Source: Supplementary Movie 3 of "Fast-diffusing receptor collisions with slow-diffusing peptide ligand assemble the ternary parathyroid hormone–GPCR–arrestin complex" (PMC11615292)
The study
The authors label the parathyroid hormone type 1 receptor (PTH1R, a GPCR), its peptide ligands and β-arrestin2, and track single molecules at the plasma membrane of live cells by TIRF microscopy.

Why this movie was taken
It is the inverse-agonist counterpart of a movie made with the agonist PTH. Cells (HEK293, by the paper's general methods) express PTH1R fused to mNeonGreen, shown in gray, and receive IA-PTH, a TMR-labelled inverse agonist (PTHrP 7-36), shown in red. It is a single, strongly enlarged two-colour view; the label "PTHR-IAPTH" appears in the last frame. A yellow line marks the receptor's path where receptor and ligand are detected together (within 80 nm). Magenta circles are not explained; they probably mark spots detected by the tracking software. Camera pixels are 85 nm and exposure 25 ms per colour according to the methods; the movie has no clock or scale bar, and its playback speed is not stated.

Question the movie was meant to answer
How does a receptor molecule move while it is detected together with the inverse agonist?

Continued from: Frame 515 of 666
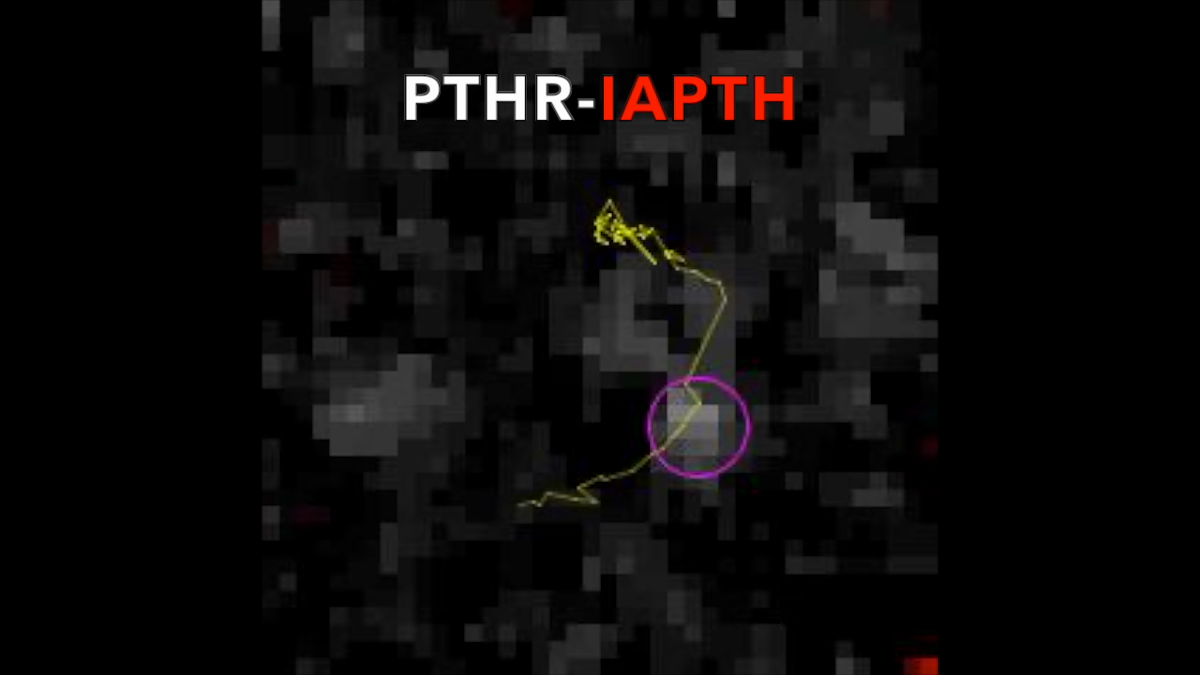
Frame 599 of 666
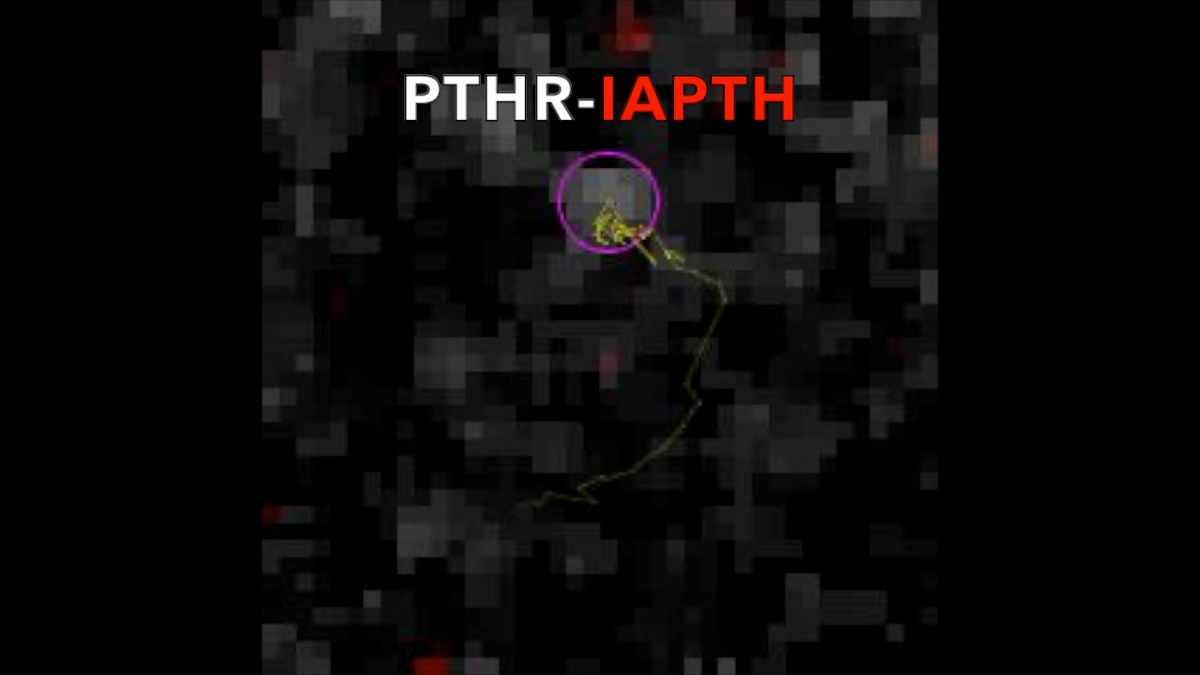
Visible PTH1R has become scarce, so this stretch says little about where receptors go. Detections fall to about 0.4 per frame, roughly a quarter of the early rate, and for more than thirty frames there are almost none; receptor spots that do appear stand out less. Progressive mNeonGreen bleaching is the likeliest reason, though a slight loss of focus could add to it. IA-PTH is also rare at first, and the co-detection path gains no new steps.

The receptor on the older part of the path shifts about 0.2 µm over a few frames, then fades. At the end, weak receptor signal lies beside the old knot without a detection, and in the next view a PTH1R without clear ligand is detected there, within about 0.15 µm. This could be a different receptor, or the former partner after its peptide bleached or left. A lone detection at such a site could also be coincidence, given the scattered detections elsewhere, so it does not show that the trap still holds receptors.

Other receptors are detected only briefly. Near the margin IA-PTH flares a few times away from detected receptors, probably passing peptide or peptide on dark receptors.

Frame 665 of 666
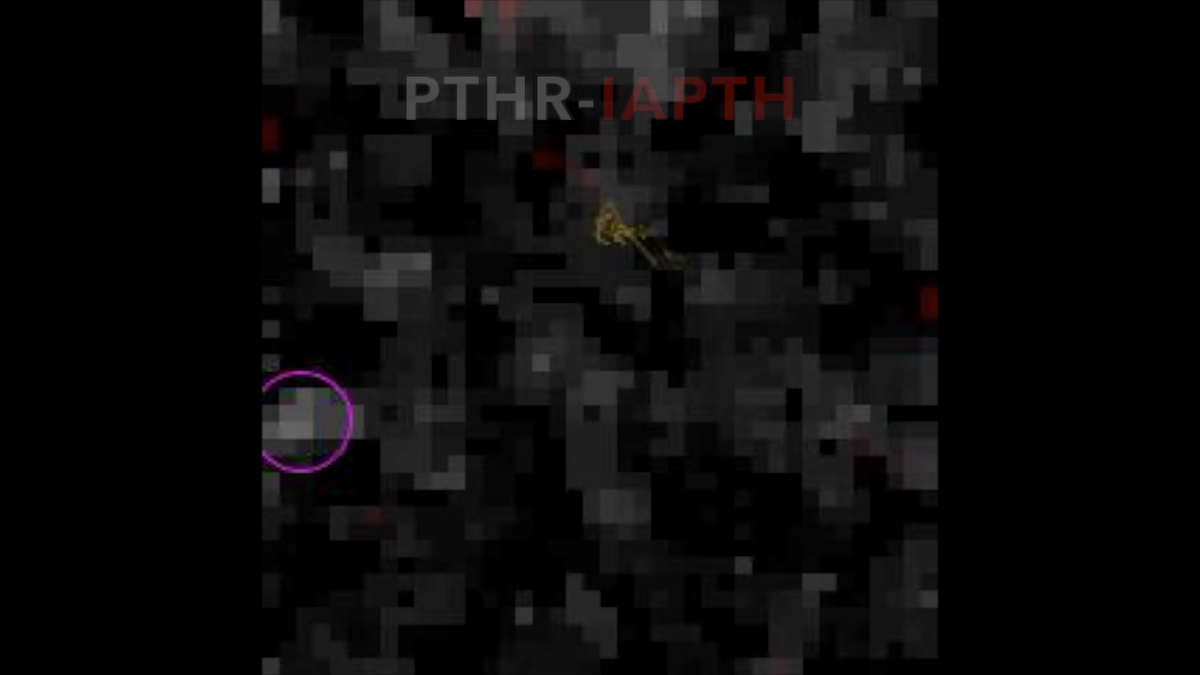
The PTH1R seen at the knot is gone by the next view examined, leaving only weak, scattered signal. This gives no support for renewed trapping, although with so few receptors still fluorescent one could stay unseen.

IA-PTH becomes active again. A patch over 1 µm long flares near the field's edge at about frame 611, and around frames 621–625 bright ligand holds within about 0.15 µm not far from the path's start. It is gone from there by the next view, when ligand lies about 0.8 µm away, with no receptor detected on either. The large patches fit clumped or fast-moving peptide; the briefly steady one may be peptide held for a few frames on a dark receptor or the coverslip. A few PTH1R are detected singly at scattered places without clear ligand.

The path's older end is only fading from the display. This single trajectory shows PTH1R travelling with inverse agonist for about 1.5 µm, then slowing into a small area and creeping out of it with ligand still present, so a receptor holding an inverse agonist can be confined, probably transiently. The trap's identity remains unresolved, and the drawn path's end is more likely a limit of detection than the end of binding.

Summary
PTH1R diffuses in the plasma membrane, where it can be slowed by barriers, scaffolds or endocytic structures. IA-PTH should occupy the receptor without activating it. The movie has no clock, so frame numbers give the times.

From frames 1 to 255, one PTH1R stayed within about 0.3 µm without visible ligand, while others roamed and were replaced. From frame 255 IA-PTH moved in from about 0.9 µm away; a PTH1R was detected on it at frames 261–263 and again from 275, and the co-detection path began by 277. The pair travelled about 1.5 µm by frame 303, dimmed, then brightened together by 313. It then slowed, advancing in short hops to 345, and filled a knot about 0.2 µm wide. The path stopped growing by about frame 371, but PTH1R was still detected on or beside the ligand at intervals to 417 as both crept out of the knot. A faint ligand trail then led to a site over 1 µm away, where PTH1R and IA-PTH were together at 427 and 441–445 before the ligand left the field. Afterwards detectable PTH1R fell to about a quarter of its early rate, probably through bleaching.

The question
The movie answers this partly. While co-detected with IA-PTH, this PTH1R moved in two phases: a fast, unusually straight run (frames 277–311, about 0.04 µm per frame net), then slow movement within a small area (313–371). Until 417 its net advance was about six times slower than in the run. A nearby apparently fixed peptide held still, so neither phase is stage drift. Shared movement and joint rebrightening support a bound complex, so inverse-agonist occupancy neither immobilised this receptor throughout nor prevented its later confinement.

One trajectory cannot say how typical this is or whether IA-PTH caused the slowing. The paper's agonist movie, also one receptor, differs: there the receptor ran into PTH that was already immobile and then stayed within about 0.2 by 0.4 µm, whereas here ligand and receptor moved together. No marker identifies the trap. Diffusion coefficients and dwell times need a stated time scale, and distances assume one block equals an 85 nm pixel.

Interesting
First, PTH1R slowed while holding a non-activating ligand, so trapping may not require activation. I am fairly sure of the slowing, but not of its cause. The receptor's C-terminal motif binds the PDZ scaffold NHERF1, which is needed for its endocytosis and recycling [PMC10987488]; deleting that motif, disrupting actin or imaging labelled clathrin would separate candidates. An early PTH1R was equally confined without visible IA-PTH, so traps may hold receptors regardless of ligand, though a dark peptide is possible.

Second, the run was straighter than random steps of that size usually give; shuffled headings matched it in under one per cent of trials. A channel between barriers, membrane flow or a moving carrier could explain it. Confidence is low, because the segment was chosen after seeing it. Many trajectories tested for persistence, with a membrane dye alongside, would decide.

Third, the complex probably outlived its drawn path and escaped the trap intact (frames 371–445). Confidence is moderate for the slow creep and lower for the final jump, where the ligand is briefly lost. Its receptor signal was up to about twice that of other receptors from frames 291 to 325 and again at 403–407, so two receptors may sometimes have been present. Other TIRF work with mNeonGreen-tagged PTH1R found it monomeric with or without ligand [PMC12718132], so brightness should be calibrated against single mNeonGreen. A more photostable receptor label would show whether the gaps are blinking.

